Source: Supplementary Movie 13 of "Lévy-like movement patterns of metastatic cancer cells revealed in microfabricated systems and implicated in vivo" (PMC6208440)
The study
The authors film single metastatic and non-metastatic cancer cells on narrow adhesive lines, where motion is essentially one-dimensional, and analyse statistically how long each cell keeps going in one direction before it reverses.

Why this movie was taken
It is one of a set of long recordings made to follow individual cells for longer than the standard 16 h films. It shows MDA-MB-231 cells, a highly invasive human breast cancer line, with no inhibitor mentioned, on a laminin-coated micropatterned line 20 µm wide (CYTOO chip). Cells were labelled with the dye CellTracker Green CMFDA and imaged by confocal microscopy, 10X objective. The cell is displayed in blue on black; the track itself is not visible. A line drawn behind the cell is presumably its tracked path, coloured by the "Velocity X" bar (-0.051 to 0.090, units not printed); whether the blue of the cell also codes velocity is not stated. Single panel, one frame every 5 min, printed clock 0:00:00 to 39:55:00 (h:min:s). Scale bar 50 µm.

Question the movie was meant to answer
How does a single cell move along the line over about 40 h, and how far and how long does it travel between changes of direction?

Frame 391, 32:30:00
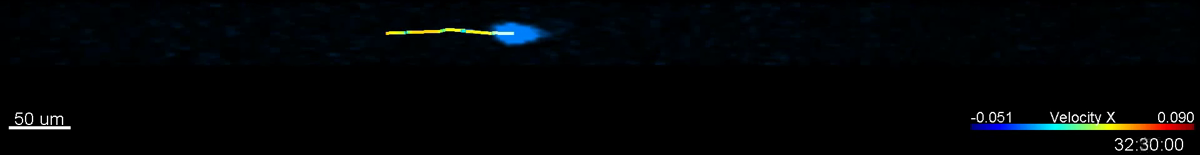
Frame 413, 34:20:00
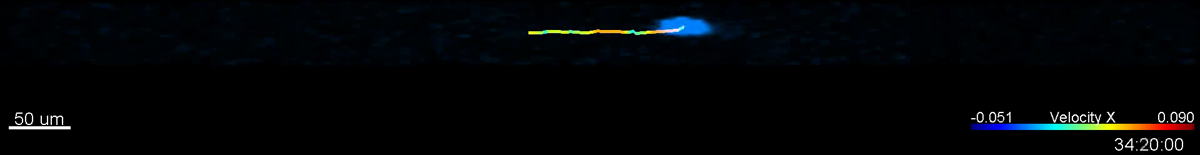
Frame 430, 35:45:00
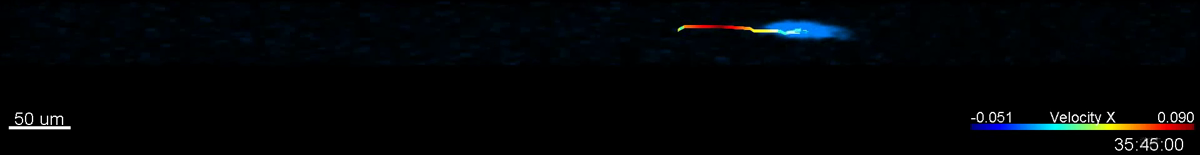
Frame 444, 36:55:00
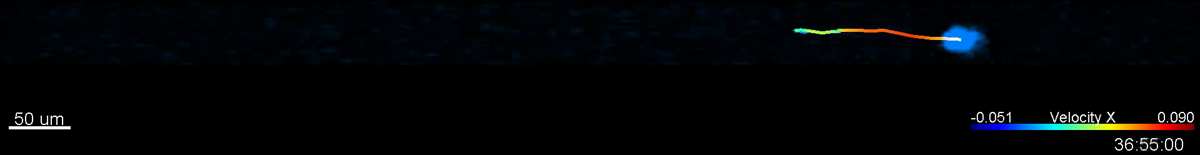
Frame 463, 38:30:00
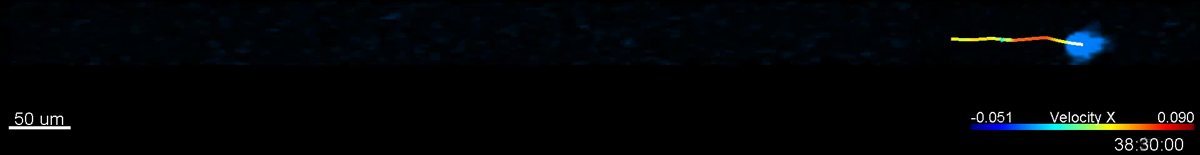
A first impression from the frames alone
The fastest sprint ends close to where the cell began, and a long tug-of-war starts at the edge of visited ground. Seen in the frames: after about 34:35 the body pauses close to the position it held for the first 6-7 h. From about 35:20 to 36:20 its front lies just past the edge of the ground it covered at the start, while the body stalls, the rear spreads back and the track folds. The earlier part of this advance, over visited ground after 30:10, had mostly short pauses. Established: footprints of epithelial cells raise speed and favour turns at the edge of visited ground (PMC8257581, cited in the notes). Inference: this cell may sense a boundary in its own deposited matrix, then break through it. This qualifies the notes' argument that footprints matter little because the cell later sprinted beyond the start. Against it: the first run crossed unvisited ground for 15 h without such stalls, the stall could reflect local laminin, and it is a single crossing.

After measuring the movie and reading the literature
One pause near the start, no boundary effect
A returning breast cancer cell does slow down where new ground begins, but it stops twice more, and more completely, far beyond that edge, and five such crossings in three cells show no more slowing than chance.

The tests that could be run do not support a boundary effect; the decisive ones, staining deposits or mapping visited ground in all 49 long tracks, could not be run.

The event is real. For eight hours the front of this cell never passed 820 px. On return the body sprinted 77 µm between 34:20 and 34:40, then slowed with its faint front touching that line. The bright front crossed at 35:10, and for 50 minutes the body made only 0.30 µm/min, with the rear spreading back 16 µm and the track folding. The sprint is fastest over 5 and 15 minutes, but the later breakout is faster over 30.

The same cell then stopped twice more for about an hour, with its front some 170 and 250 µm past the edge and its rear on new ground too. Those stops were tighter, with similar length and rear extension. It had also paused three times for 45 minutes or more inside visited ground. The edge stop is one of a series.

Supplementary Movies 14 and 15 add two cells, giving five deep returns in three cells. The next hour's progress averaged 35 µm against 57 µm elsewhere in the same advances (P = 0.16; 0.22 without the main cell). Strict stalls of 45 minutes were no more frequent near these edges (1 in 6.0 h) than inside (7 in 42.3 h). Three of five crossings were followed by a backstep over 20 µm, against 2.4 expected.

Some measurements lean the other way. Progress dips around the edge and recovers 50 µm beyond; all three cells moved somewhat slower when leading onto new ground (untested for significance); and long stalls are commoner at the record edge in general, though starting dwell and turning points inflate that. A weak effect remains possible. Two of three cells slowed on returning to a place where they had lingered, which a local flaw in the unseen track would also explain.

The nearest paper, a review, says MDA-MB-231 cells on fibronectin lanes switch spontaneously between moving and spread states and show no observable memory effect (PMC11062138). Footprint-edge reversals are known in MDCK and Caco2 (PMC8257581). The source paper describes small steps between long runs and plots trajectories and persistence times, never visited ground.

My reading is ordinary stop-go migration near an edge that exists only in our record (inferred, about 75%). The pauses are seen; their cause is untested.

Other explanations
1. Self-deposited footprint edge (about 12%). For: the dip profile and slower travel on new ground in 3 of 3 cells; known in MDCK and Caco2. Against: 2 later stalls with no edge; the same strict stall rate at edges as inside; P = 0.09-0.32; no memory effect seen for MDA-MB-231 on fibronectin lanes. Deposits untested.

2. Local track property (about 10%). For: 2 of 3 cells (main, Movie 15) lingered at the start for hours and slowed there on return; the third (Movie 14) left its start at once and passed it with little slowing (69 µm in the next hour). Untested: the line is not imaged, and a dwell-dependent footprint would look the same.

3. Late change of state (phototoxicity, dye loss, stress; about 3% alone, may contribute). For: segmented area falls from about 1,200 to 800 px after 30 h with jerkier motion. No control available.

4. Segmentation artefact: rejected; raw frames and the authors' drawn track agree.

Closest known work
Nearest: PMC11062138 (opened), review. Same: MDA-MB-231 on 1D lanes, spontaneous switching among moving, spread and rear-oscillating states; it states no memory effect is observable at 50-100 ng/cm2 fibronectin. Differs: fibronectin, not laminin.

PMC8257581 (opened): MDCK and Caco2, mildly RPE1, reverse at the edge of visited ground on fibronectin lines and overshoot it. Same: 20 µm lines, visited/unvisited edge. Differs: cell types, fibronectin, many cells, conditioned substrates, reversals rather than a pause.

PMC4886529 (opened): MDA-MB-436 on ring lanes alternate run and rest states and enter rest at a non-adhesive barrier. Differs: cell line, imposed barrier.

PMC4749554 (search result only): continuous and discontinuous migration modes; a lead.

Left as new: nothing established.

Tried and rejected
All re-exits of >=40 µm (8 events, 7 usable) against interior crossings: no difference (P = 0.53 at 60 min, 0.38 at 90).

Five deep re-exits (>=100 µm), chosen after the first look: P = 0.09-0.32 against the same advances; 0.56-0.68 against speed-matched times, a looser null that includes reversals.

Backstep test: not beyond chance, P = 0.40-0.50.

Spatial dip as evidence: not accepted; 5 events, correlated points, and 2 of 5 edges are places where the cell had itself turned back.

Positive control: the 30-min measure ranks the main stall at the 5th percentile of its own advance, so it can see a stall. Its power with 5 events is low. The strict stall measure misses back-and-forth motion at an edge, as in Movie 15 (51 µm backstep); hence the backstep test.

Corrected from my first draft: the later stalls lie about 170 and 245 µm of body travel beyond the first, not 137 and 205; Movie 15 has no unclipped interior stall of >=45 min, so interior stalls of that length occur in 2 of 3 cells.

Limits: ground visited before recording, or by other cells, is unknown; the track is not visible.

